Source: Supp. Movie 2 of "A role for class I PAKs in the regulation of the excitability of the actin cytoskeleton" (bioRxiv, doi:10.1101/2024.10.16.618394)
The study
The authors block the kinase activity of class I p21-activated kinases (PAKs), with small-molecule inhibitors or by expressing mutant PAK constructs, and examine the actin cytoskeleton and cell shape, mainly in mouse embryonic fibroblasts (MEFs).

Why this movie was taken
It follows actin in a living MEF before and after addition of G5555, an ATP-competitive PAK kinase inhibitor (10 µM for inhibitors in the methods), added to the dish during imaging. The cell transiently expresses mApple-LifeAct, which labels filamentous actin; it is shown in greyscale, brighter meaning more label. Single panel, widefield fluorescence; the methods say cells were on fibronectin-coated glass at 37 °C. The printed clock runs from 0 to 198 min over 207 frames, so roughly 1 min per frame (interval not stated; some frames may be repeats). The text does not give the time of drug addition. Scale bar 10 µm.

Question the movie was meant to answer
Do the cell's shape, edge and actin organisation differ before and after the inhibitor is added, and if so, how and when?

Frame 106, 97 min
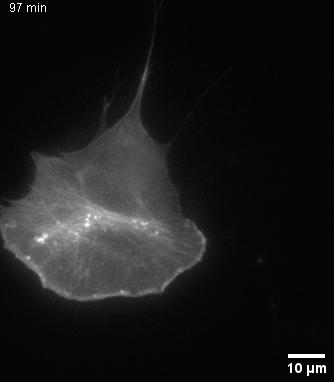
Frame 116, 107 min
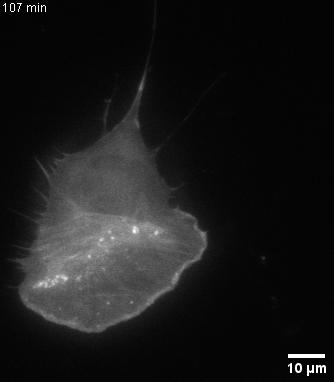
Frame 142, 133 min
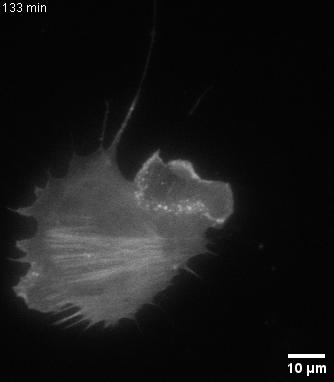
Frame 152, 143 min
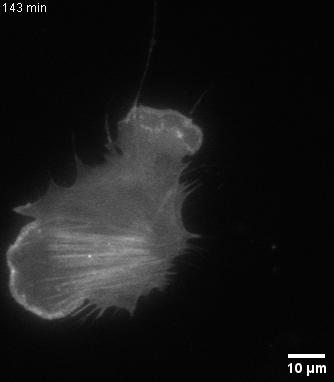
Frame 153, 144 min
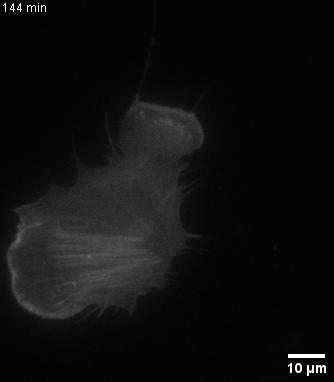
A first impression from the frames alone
Protrusion circulates round the margin, and a second front starts round in the same rotational sense. Seen: the sheet loses the flank that caves in after 91 min. It then occupies the outermost front (107-115 min), the opposite flank (121-127 min) and finally the margin beside the old tail thread (133-143 min). The first flank regains a rim at about 135 min, roughly 40 min after losing it. That second front then spreads onto the next sectors in the same order (150-198 min). Established: excitable actin systems can carry travelling or rotating waves with a refractory period. Inference: with PAK kinase blocked, the cortex may act as a rotating excitable medium, and the 40 min gap would bound its local recovery time. Chance or a preferred substrate direction could also give two turns in the same sense.

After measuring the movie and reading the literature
A protrusion sweeps once around a drugged cell
In one mouse fibroblast given a PAK kinase inhibitor, a broad actin-rich sheet lost one end and swept about three-quarters of the way around the cell in about 50 minutes, but the next sheet grew from a new spot in both directions rather than clearly beginning a second lap.

What failed comes first. The claim that a second front starts round in the same rotational sense is not supported. In the window when it runs (132-165 min) the directional bias is +0.12, no different from mirror-symmetric surrogates (p = 0.53; 0.59 at the other threshold). Its arc widens at both ends, from 185-225 degrees at 138 min to outer limits of 150 and 310 degrees at 170 min, as the images show. It starts at the lower left at about 130-132 min, about 20 µm from a remnant that had just collapsed, while the first front is still active on the far side. The left of the cell leaves the field, so weak directionality could be missed.

The gap of about 40 min is also not a constant. The same sectors protrude again 15 to 38 min after they start to retract, depending on position.

The first sweep is real. The sheet grew both ways, its upper-left end collapsed at 91-97 min, and the protruding arc then moved counter-clockwise on screen through about 270 degrees in about 50 min, with retraction following it. The bias of +0.35 in 91-150 min exceeds surrogates (p = 0.003 at both thresholds) and is not significant before the drug or during the earlier growth. The window was picked after seeing the sweep and it is one event in one cell. Speed is uneven, 3.4 then 7.6 degrees per min. Drift and repeats do not explain it.

Movie 3 is the only other movie of five with a measured, significant direction: clockwise overall (p = 0.003), with two same-sense bands, but the first pass alone is not significant (p = 0.47) and a third turns back. Movie 5 has many waves going several ways. There is no vehicle-only movie, so drug dependence of the sweep is untested.

All main figures were opened. This movie appears only in Fig. 1A, which stops before the sweep. The paper already says that waves traverse the cell after G5555 (Movie 5, Fig. 3E) and that PIP3 fills the rings (Fig. 4). PIP3 in this cell is inferred. Circling and spiralling actin waves in fibroblasts are published. What is left is a slow marginal sweep after PAK inhibition in one cell, most likely a known kind of actin wave made one-way by losing one end; that cause is an inference from the order of events.

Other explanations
1. Re-entrant rotation with a fixed refractory time. For: one sweep of about 270 deg; Movie 3 has two same-sense bands. Against: second front not directional (p = 0.53-0.59), starts while the first is still at the upper right, sectors between (about 450-480 deg) show no passing protrusion, gap varies 15-38 min. About 0.08.
2. Ordinary fibroblast pivoting plus a chance new protrusion. For: one cell, two events, uneven speed. Against: ordered retraction and a puncta arc that follows the front. No vehicle cell to compare, so not excluded. About 0.18.
3. Substrate or geometric guidance: Movie 3 turns the other way, so no fixed handedness, but a local cue is not excluded. About 0.03.
4. Drift, focus or splice artefact: rejected. About 0.01.

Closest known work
Nearest: PMC4289068 (passages opened). Fibroblast circular dorsal ruffles spiral (5-10 min per turn, one with eight turns in about 70 min), circle the nucleus, and recur about every 6 min on disk-like cells. Same: circulating actin waves in fibroblasts. Differs: dorsal ruffles, faster, no PAK inhibition. Left as new: a slow sweep (about 270 deg in 50 min) of the protruding margin after PAK inhibition, in one cell.
PMC12273633 (passages opened): published version of the source; says waves travel around the cell; the passages read do not describe circulation in Movie 2.
PMC3914813 (passages opened): excitable lamellipodium model; cites lateral waves round many spreading cells (original not opened).
PMC6705860 (passages opened): microglia lateral ruffles set turns, period about 6 s.
PMC5481797 (abstract only): dorsal ruffles as bistable fronts.

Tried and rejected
First mask sat in the widefield halo and was replaced. Rim-brightness kymographs were dominated by spikes. The debris-spot drift check lost its target; the static thread was used. Two searches for pivoting and amoeboid-wave papers missed their targets. Movie 1 cells too small. Movie 7 mask includes neighbour and halo. Cannot be run: vehicle movies, many cells, larger field, PIP3 sensor in this cell. Surrogates assume a stationary Gaussian field, which these edge data are not strictly.

